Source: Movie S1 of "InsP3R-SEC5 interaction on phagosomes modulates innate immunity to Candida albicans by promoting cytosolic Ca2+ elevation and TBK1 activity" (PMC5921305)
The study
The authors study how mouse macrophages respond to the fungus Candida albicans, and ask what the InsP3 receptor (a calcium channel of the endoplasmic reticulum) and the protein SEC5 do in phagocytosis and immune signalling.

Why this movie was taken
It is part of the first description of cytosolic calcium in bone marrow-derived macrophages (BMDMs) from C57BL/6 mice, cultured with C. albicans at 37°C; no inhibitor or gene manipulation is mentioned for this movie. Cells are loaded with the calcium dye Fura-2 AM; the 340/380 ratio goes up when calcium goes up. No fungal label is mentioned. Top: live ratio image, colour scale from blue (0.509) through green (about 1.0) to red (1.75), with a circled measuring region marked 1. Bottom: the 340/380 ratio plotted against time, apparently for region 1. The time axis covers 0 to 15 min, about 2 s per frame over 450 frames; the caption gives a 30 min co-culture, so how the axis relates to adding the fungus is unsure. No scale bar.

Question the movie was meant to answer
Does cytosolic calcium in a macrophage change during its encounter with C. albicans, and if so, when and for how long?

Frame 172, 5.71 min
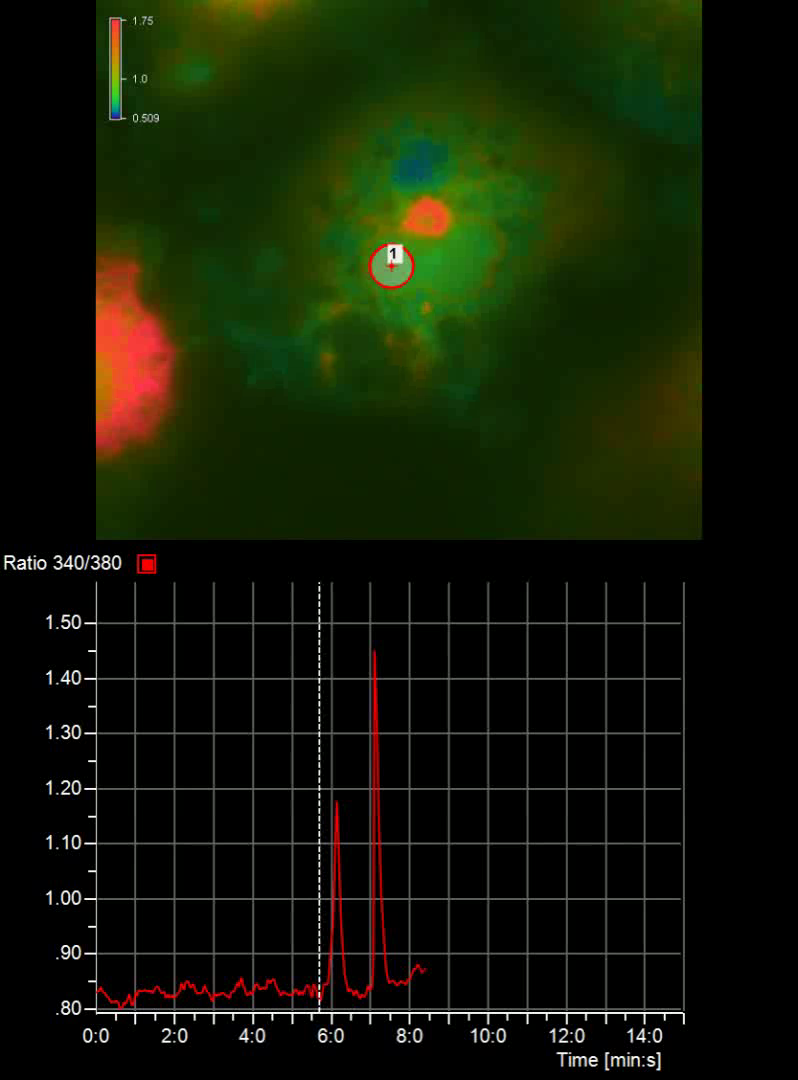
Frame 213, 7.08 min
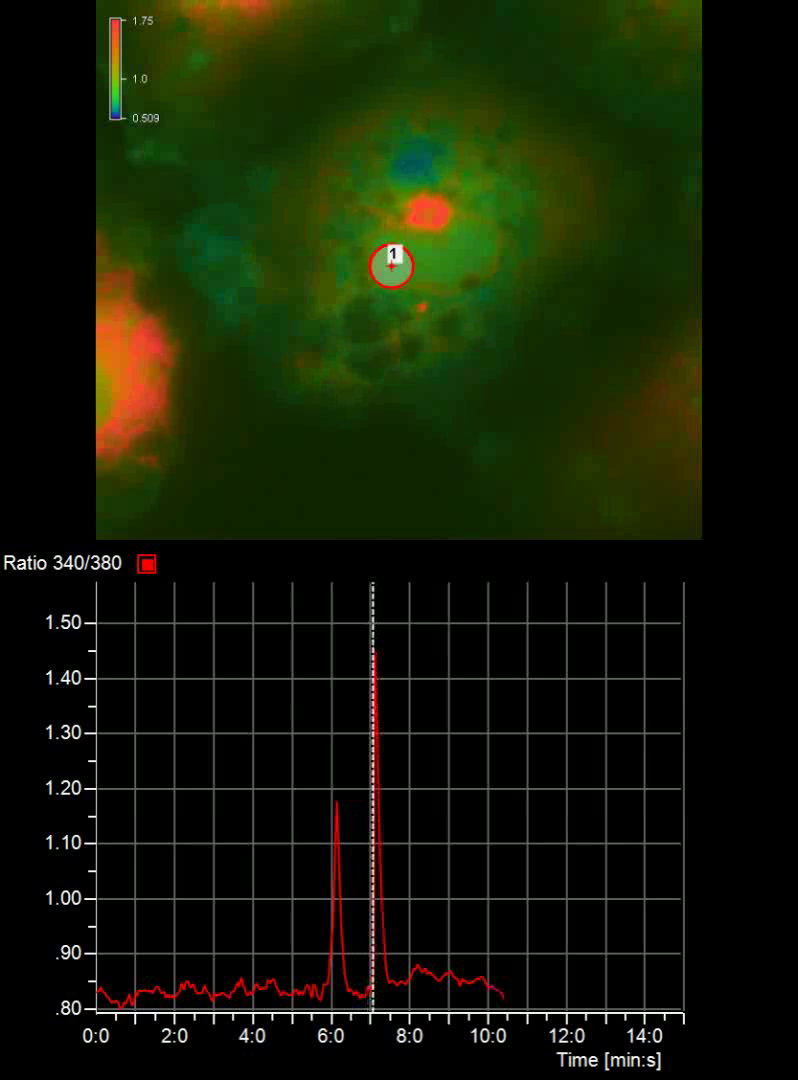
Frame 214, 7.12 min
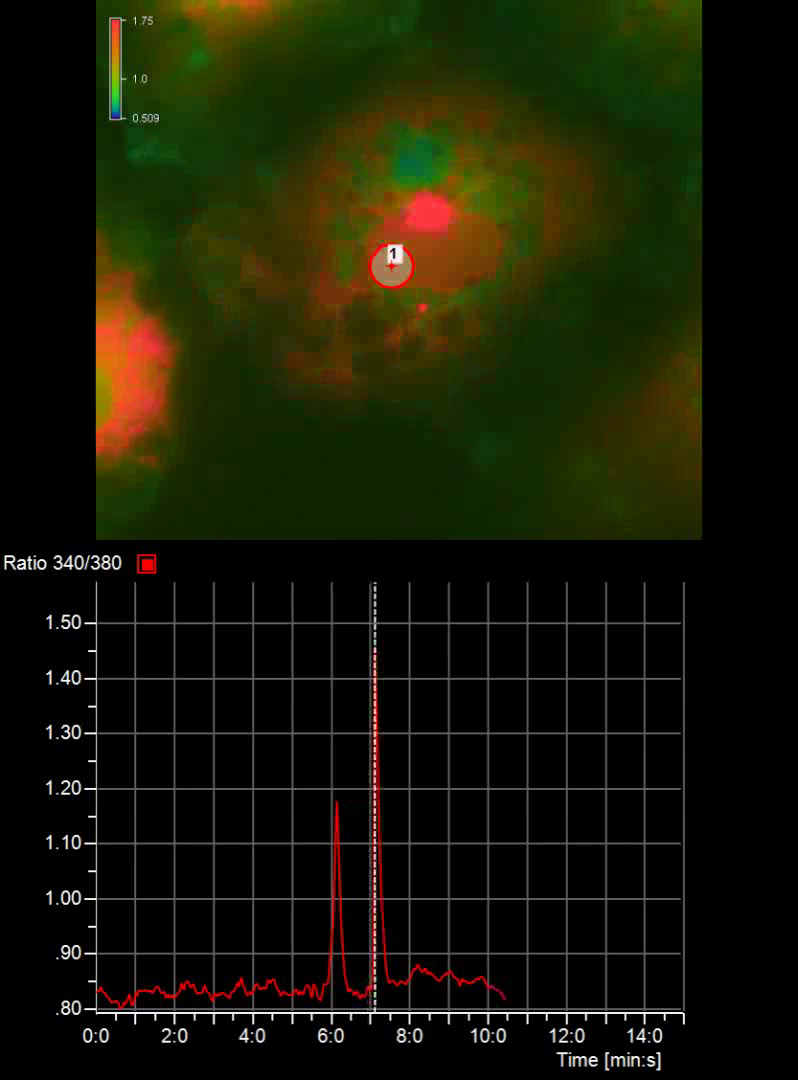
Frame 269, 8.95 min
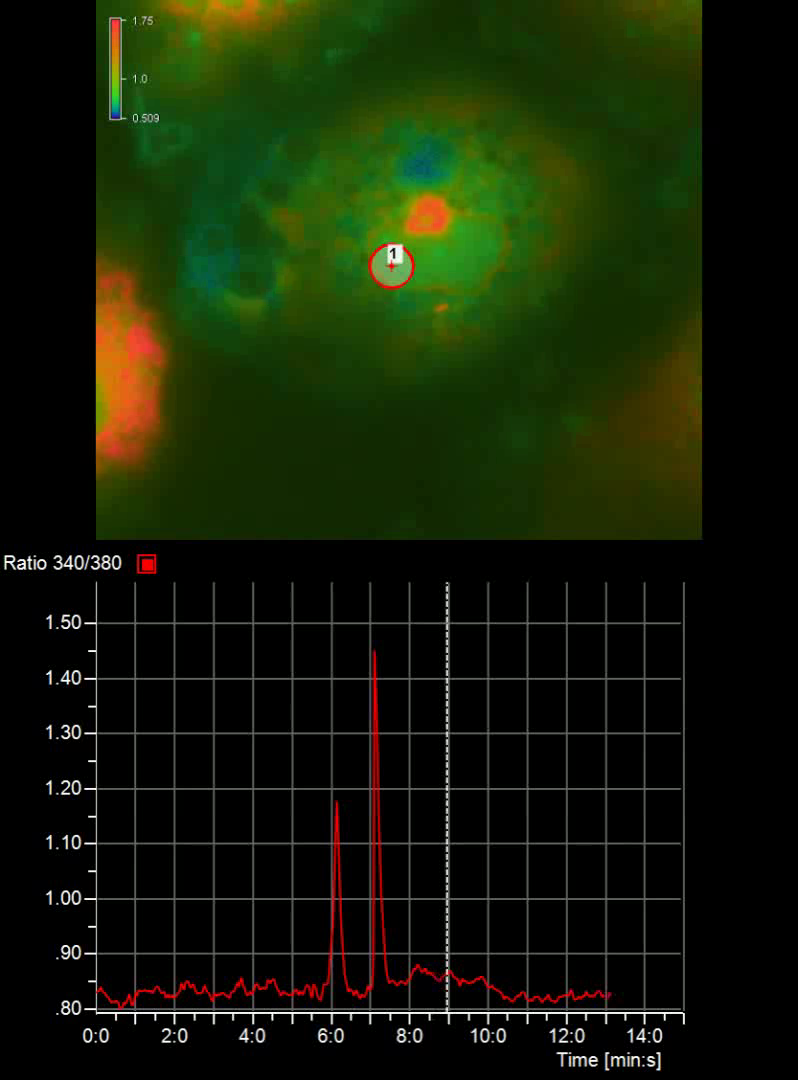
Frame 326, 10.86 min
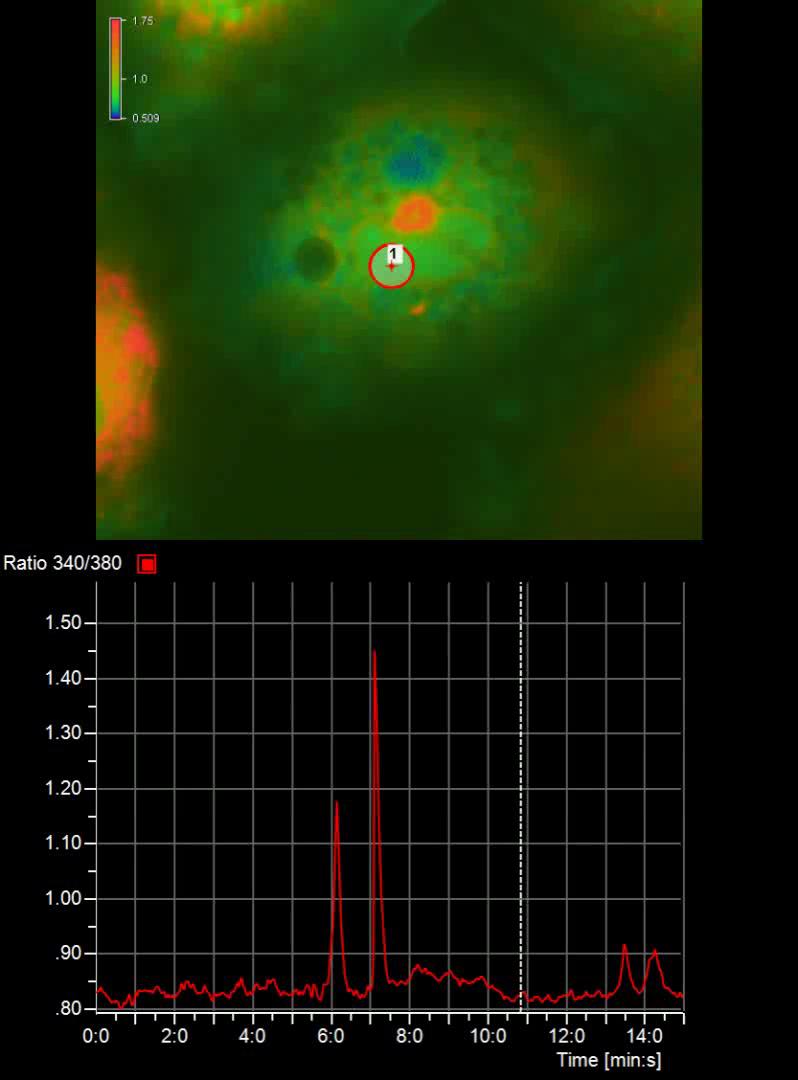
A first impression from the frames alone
The cluster of dye-poor vacuoles is lost within about a minute after the large calcium spike. At 7.08 and 7.12 min the lobe holds many sharply outlined dye-poor spaces. At 7.28 min they are blurred, at 7.68 min about one clear space is left, and by 8.12 min the cluster is gone (seen). The notes record the loss but not how closely it follows the spike. Calcium could promote fusion of these compartments with the plasma membrane or each other, solute and water loss, or actomyosin retraction of the lobe (inference). Calcium-driven membrane fusion is established in other cells, and an exocyst link is interesting because the study concerns SEC5, but this movie does not test it. Loss of focus or retraction alone could look the same, and compression probably adds blur just after the spike.

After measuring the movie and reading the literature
Fluid-filled spaces fade after a macrophage calcium spike
In one mouse macrophage, four dye-poor spaces fade over roughly 10 to 80 seconds after one large calcium spike, but the lobe holding them began to draw in before the spike, an earlier smaller spike left at least two of three spaces in place, and nothing in the movie can show that calcium was the cause.

The tests that would settle cause cannot be run here: there is one cell, one movie, no z-stack, no membrane or fluid marker and no calcium-buffered control. What follows is therefore a description plus comparisons within one cell.

A macrophage probing its surroundings throws out ruffles that can trap fluid, leaving dye-poor spaces that ripen and vanish. The lower lobe appears to do this: a ruffle spreads from about frame 122 and ring-like spaces appear by 146, then move and change shape (macropinosome identity is inference).

The loss is real. All 4 of 4 well-walled spaces present at frame 213 are gone or nearly gone by about 254 and none returns. It is staggered: two fade within about 15-30 s, one keeps a complete wall to about 28 s, and the largest fades until about 80 s. The video refreshes every 12 frames, with an extra refresh at the spike, and losses bunch there, so times carry about 24 s of uncertainty.

Is the spike the cause? Some evidence says it need not be. The margin was already drawing in at frames 208-212 while the ratio was flat. After the smaller first spike, 2 of 3 spaces clearly persist and the third is ambiguous. In the left lobe, 1 of 3 spaces vanishes with no spike.

Other evidence cuts the other way. Four of four against one clear loss of three hints at a higher rate after the spike, though numbers are tiny. A larger withdrawal at frames 140-160 left spaces in the lobe, so withdrawal alone is not enough. A granule close to the largest space stays sharp, which weakens the idea that this part of the lobe lifted out of focus. Whole-field defocus is excluded by that granule and the sharpening left lobe.

The largest space fades without a burst, at nearly constant apparent width until about frame 242. Gradual fading does not favour fusion with the cell surface, but coarse time and space resolution cannot exclude it for the spaces lost first.

The source passages report the calcium rise and uptake only; Fig. 1a shows another-looking cell. Movie S2 cannot test repetition. Spontaneous macropinosome shrinkage in these cells over minutes is published.

I favour ordinary turnover in a withdrawing ruffle (about 58%), with a spike effect of some kind still possible (about 32% in all). The cause is not shown, and nothing here tests SEC5 or the exocyst.

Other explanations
1. The spike speeds lobe withdrawal or ruffle collapse: about 18%. For: 4 of 4 lost after the largest spike; edge later retreats to 376. Against: retreat began before the spike; from 214 to 238 the edge hardly moved (388 to 388).
2. Spike-driven ion and water loss (faster macropinosome shrinkage): about 8%. For: spontaneous shrinkage in BMDMs is published. Against: the main space keeps about 28-36 px apparent width to frame 242, reaching 24 px once at 246, though 4 px measurement steps would hide modest shrinkage.
3. Calcium-triggered fusion with the plasma membrane (exocyst): about 6%. For: established elsewhere. Against: two spaces keep complete walls 24-30 s after onset, and fading is gradual. One quick loss near the codec refresh cannot be excluded as fusion. SEC5 is not tested.
4. Mostly compression or colour display: about 9%. For: losses bunch at refresh frames; lobe detail drops stepwise. Against: no space returns at later refreshes, while left-lobe spaces do resolve.
5. Whole-field focus change: about 1%; granule and left lobe stay sharp.

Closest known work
Nearest: PMC9203271 (passages opened). BMDM macropinosomes shrink to roughly 20% of initial volume from 5 to 15 min after M-CSF. Same: cell type and large vacuoles lost in minutes. Differs: M-CSF, dextran label, ion channels, no alignment to a cytosolic calcium spike. Left as new: only the timing of 4 losses after one spike in one cell.
PMC9630563 (passages opened): review of macropinosome resolution by water loss; no spike-linked loss in passages read.
PMC9012786 (passages opened): Piezo1 calcium influx blocks ruffles in A431 cells; formation, not loss.
PMC6935858 (passages opened): review of vomocytosis with possible calcium role; Cryptococcus phagosomes.
Abstract only: PMC4823870 (extracellular calcium and macropinocytosis), PMC8355319 (3D macropinosome formation), PMC6978423 (lysosomal calcium and exocytosis in phagocytosis).

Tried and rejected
- Left-lobe detector counts (4 at frame 276, 1 at 300) first looked like three spontaneous losses. Tracking with wall closure reduced this to 1 clear loss of 3: two detections merge into one track and one is ambiguous.
- "No loss after spike 1" narrowed to 2 of 3 kept, 1 ambiguous.
- Lobe area on the green channel is unusable across the spike: ratio colour alone drops it from 24,676 to 16,254 px at frame 214. The edge measure is also colour-sensitive at spikes, so only 205-213 is used for pre-spike motion.
- Raw vacuole counts flicker between 3 and 7 before the spike; individual tracks used.
- Residual detection near (380,310) taken as a gap beside nucleus and granule (inference), not counted.
- Tracker positions after loss ignored. First script failed on a missing module.

